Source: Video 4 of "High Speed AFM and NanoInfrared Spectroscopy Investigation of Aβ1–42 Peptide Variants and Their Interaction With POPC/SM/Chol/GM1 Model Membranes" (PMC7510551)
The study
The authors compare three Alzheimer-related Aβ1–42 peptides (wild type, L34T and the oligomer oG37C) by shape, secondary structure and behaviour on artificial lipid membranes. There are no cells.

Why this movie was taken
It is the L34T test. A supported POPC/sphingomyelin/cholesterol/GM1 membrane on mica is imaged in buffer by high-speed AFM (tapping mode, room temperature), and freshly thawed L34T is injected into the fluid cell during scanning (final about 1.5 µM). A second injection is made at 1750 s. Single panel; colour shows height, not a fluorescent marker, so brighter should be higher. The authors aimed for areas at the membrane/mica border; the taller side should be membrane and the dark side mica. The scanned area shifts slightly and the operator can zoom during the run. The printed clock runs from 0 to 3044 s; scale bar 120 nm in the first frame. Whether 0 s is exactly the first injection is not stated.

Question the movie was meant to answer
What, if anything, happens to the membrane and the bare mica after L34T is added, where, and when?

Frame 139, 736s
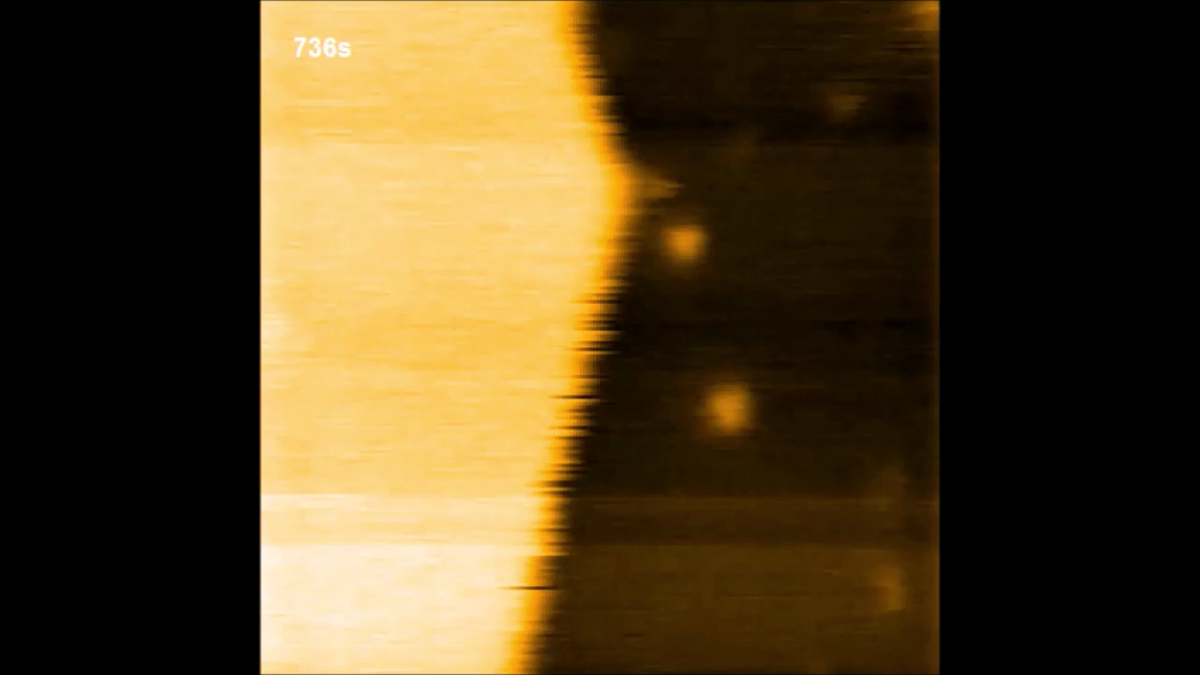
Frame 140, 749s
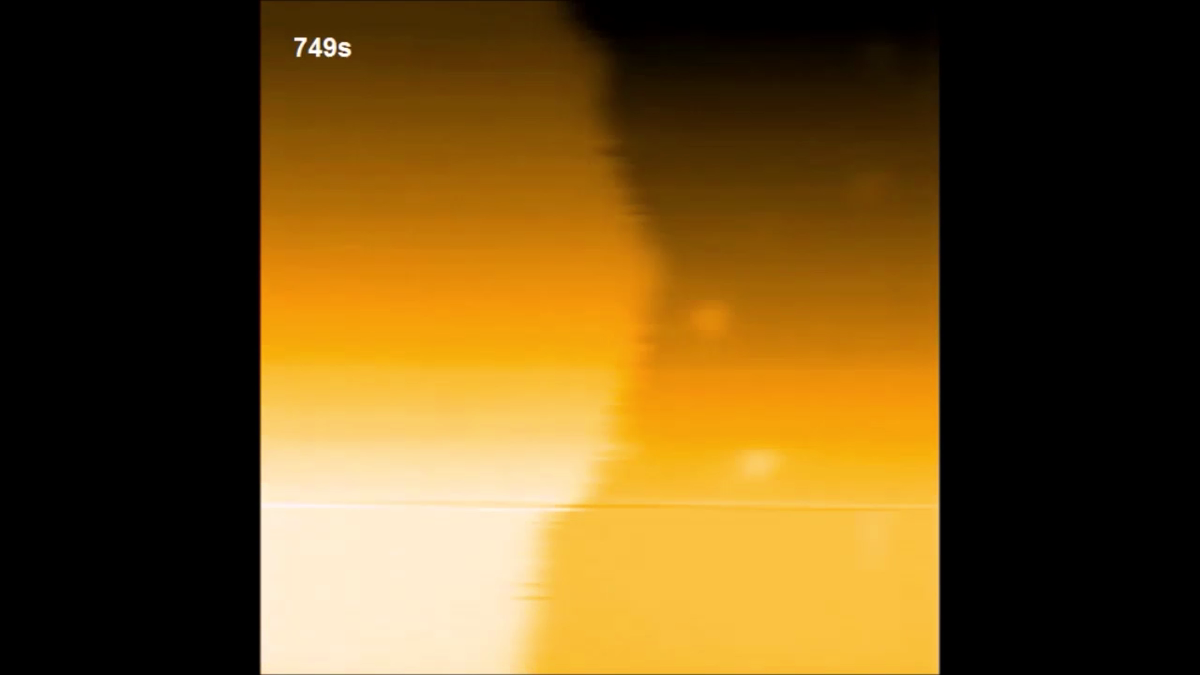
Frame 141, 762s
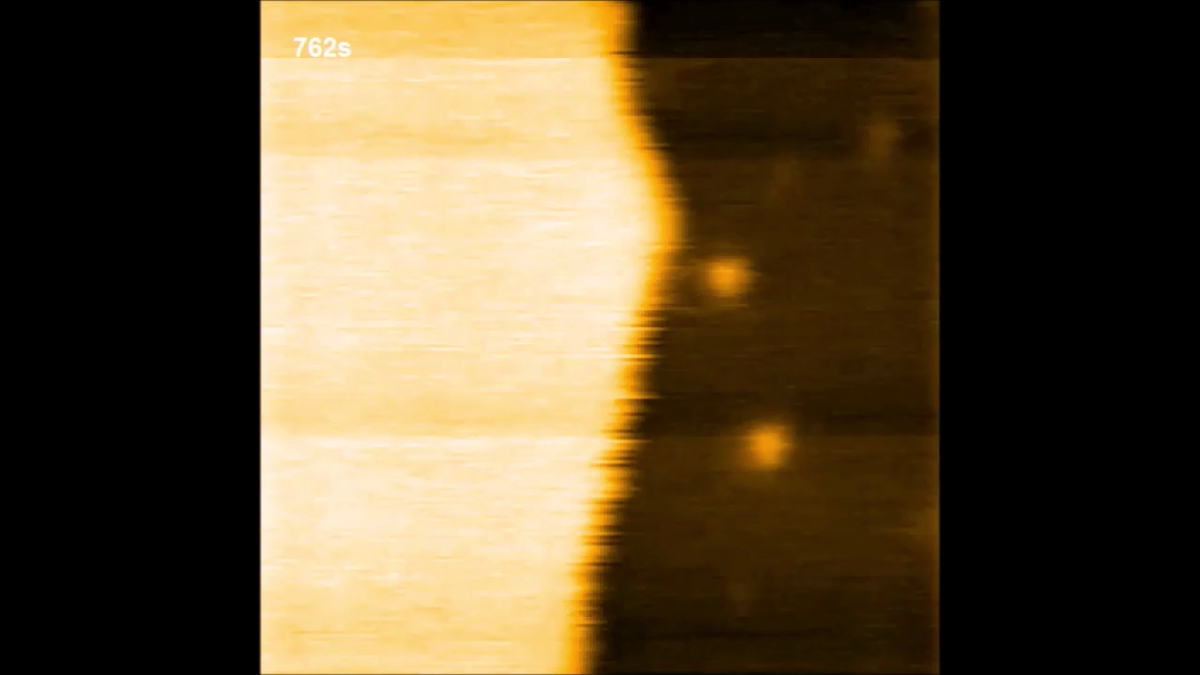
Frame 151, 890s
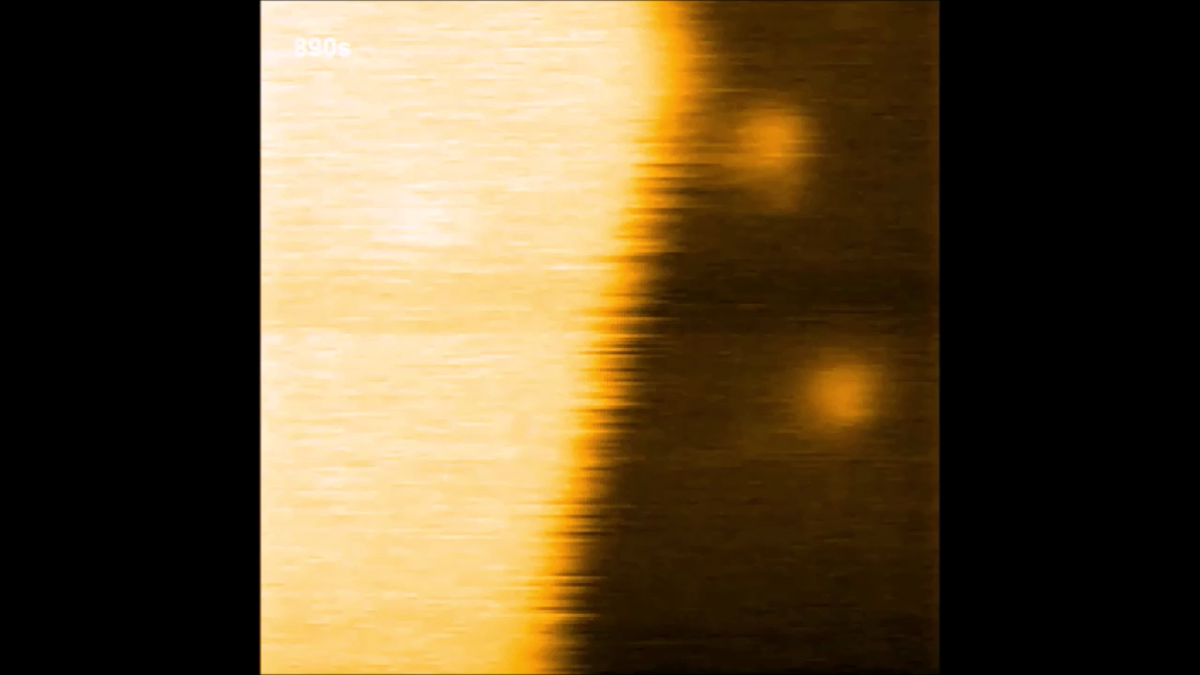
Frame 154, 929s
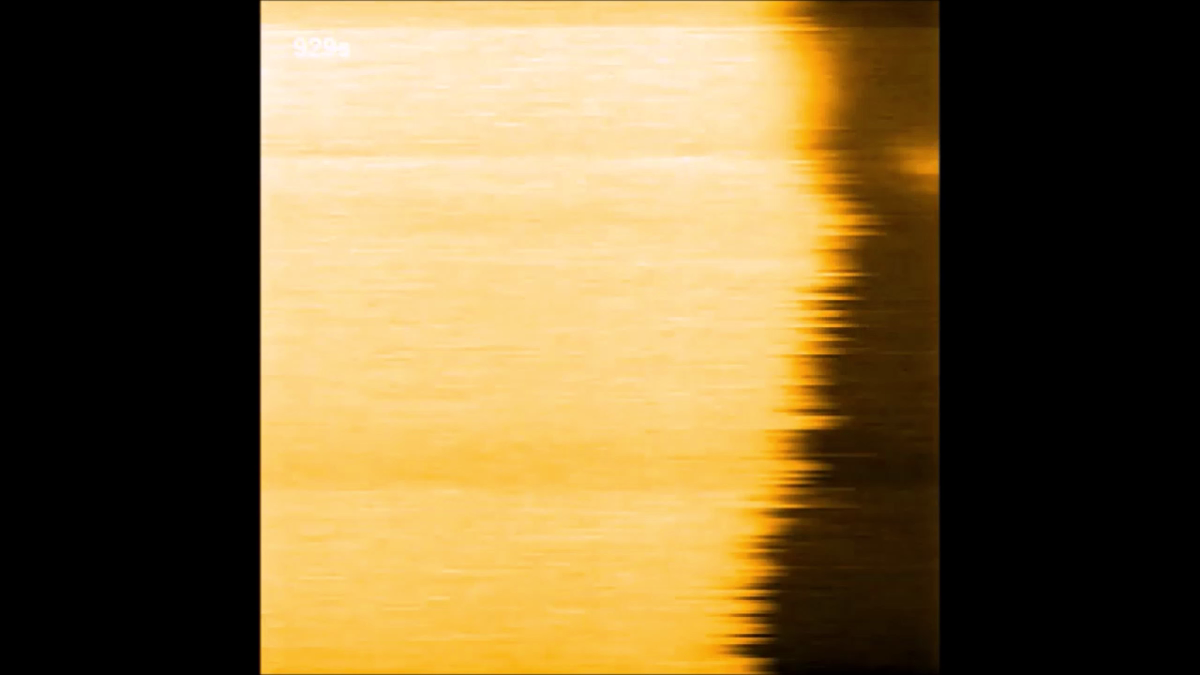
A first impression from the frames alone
The lipid edge is smooth at the corner and jagged on the flanks, as if pinned at one point. Seen: at 736, 762, 826, 1057 and 1404 s the rim is smooth at the corner and its line-to-line jaggedness grows down the lower flank. At 2109, 2224 and 2288 s the view moves to the upper flank. Jaggedness is then strong far from the corner, while the stretch nearest the corner at 2224 s is smooth. The smooth zone therefore seems to follow the membrane rather than a fixed part of the scan or one edge slope. Known: a free fluid edge fluctuates, and pinning or stiffer lipid damps this locally. Inference: the corner is a local anchor and the flanks are mobile. Against it: the teeth sometimes look regular, so vibration or poor tip tracking could contribute.

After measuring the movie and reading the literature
One stretch of membrane edge stays unusually still
On the single artificial-membrane border filmed here, a stretch of about 250 nm ending at a corner keeps a steady outline, while the edge just below it, in 92 of 92 usable frames, jumps sideways about twice as much from scan line to scan line, and the pattern stays with the membrane as the view drifts.

What cannot be tested comes first: the paper publishes one scan direction, a clipped colour scale and one steady edge, so the cause of the pattern is inferred and nothing is claimed beyond this edge.

The movie shows the border of a supported lipid stack on mica while L34T, a peptide that hardly touches it, is added. The first reader saw a rim smooth at a blunt corner and toothed on its flanks, and suggested an anchor at the corner. The contrast is real. The flank below the corner is rougher than the stretch above it in 92 of 92 frames, by a factor of 1.9, and the far upper part is rougher than the near upper part in 27 of 28. In 28 frames with a clean trace the corner itself is the quietest place (below the flank in 28, below the upper stretch in 26). But the quiet zone is lopsided: about 230-250 nm upward and only some tens of nm downward.

The pattern belongs to the membrane. The corner drifted over much of the picture, and the same image rows are quiet when they hold the upper stretch and rough when they hold the lower flank; image row adds almost nothing once landmark is known. A particle on the same scan lines moves 0.5 pixel from row to row against 3.2 for the edge, in 133 of 133 frames, which excludes vibration. The effect survives matching apparent wall width and contrast, 17 of 17 frames. The teeth are redrawn at random: registered frames 12.8 s apart correlate no better than a control without any fixed part, and the test would have seen a 25% fixed part.

Some results go against a simple anchor. Roughness does not grow with distance on both sides, and falls again far below the corner. One pin should calm both sides alike. Signed slope also correlates with roughness, since it flips at the corner, though stretches of equal slope differ.

Inferred: the quiet stretch has several anchors or a stiffer rim (0.6). The main rival is the tip pushing loose lipid or tracking a locally different wall (0.3); the wall is tall and the tip amplitude about 2 nm. Whether the zone predates the peptide is unsettled, since the one image before injection is blurred and ambiguous.

Three other movies hold no comparable edge. Figure 7 shows the pattern without comment. PMC9097520 is the nearest paper opened, on patch-edge stability; a map along one edge is what remains new. It is a steady pattern in one specimen, physically unsurprising and of modest interest.

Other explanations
1. Tip tracking or wall shape (parachuting off a wall of some 15-20 nm with a 2 nm amplitude tip): about 0.3, the main rival. Width and contrast matching does not remove the effect, but the colour scale clips and a local overhang or layer number is invisible. Log ratio correlates 0.20 with width difference and -0.07 with contrast difference. The particle control is a lower object than the wall, so it tests vibration, not parachuting. The tip was clearly blunter in the first 86 frames (width about 40 px).
2. Whole-line vibration or timing jitter: about 0.03. Particle control 133 of 133; no single tooth frequency.
3. Edge slope: about 0.05. The near-upper and far-upper stretches have like slopes (0.24-0.30 and 0.25-0.34) but different roughness. Against me: signed slope alone has R2 0.20 and side of corner 0.18, because both change at the corner; absolute slope alone has 0.01.
4. Position in frame or feedback drift: about 0.03. Image row alone does correlate (0.33) but adds 0.01 once landmark is in.
5. L34T coating or pinning: about 0.1. One pre-injection image reads 1.8-3.9 px well below the bright blob and 4.4-7.3 px around it, but it is blurred, and above the blob it reads 1.9-4.0, no clear excess. In the early frames after injection the change is only gradual (5.4 to 2.3 px), with uncalibrated scales. So whether the zone predates peptide is not settled.
6. Single pin at the corner (the reader's view): about 0.15. The corner is the quietest point (26 of 28), but one pin should calm both sides alike and the quiet zone is lopsided.

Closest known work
Nearest opened: PMC9097520 (opened by keyword). Lipid and polymer patches on glass and PDMS; treats patch-edge stability, and substrate pinning as a cause of immobile lipid. Same idea of edges and pinning; left as new is a line-by-line map of steady and unsteady stretches along one edge.
PMC7510551 (opened): same data; edges discussed only as where disruption starts.
PMC12735085 (opened by keyword): Pep-1 erodes patch boundaries first; peptide damage, not an undamaged edge with two kinds of stretch.
PMC5102442 (opening of abstract only): pinned sites in rupture of supported double bilayers; a rupture model.
Frizzled, mobile step edges on crystals are general knowledge; search a check returned no matching paper.

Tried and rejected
Whole-line vibration. Frame position and slope. Width or contrast difference as the cause. Frozen edge shape (the a check version had no positive control, a check adds one). A dominant tooth frequency. Linear growth of roughness with distance on both sides. Amplitude on zooming: the lower flank reads 3.0-4.5 nm zoomed against about 3.1-3.8 nm unzoomed, better kept in nm than in pixels, but the zoom factor rests on the 80 nm bar. The zoomed lower flank does grow steadily with distance; the unzoomed one does not keep growing. On the near-upper stretch the contours shift together less well (r 0.06-0.80), partly because little signal is left there. Frames 1-86 are each repeated about four times and were thinned.

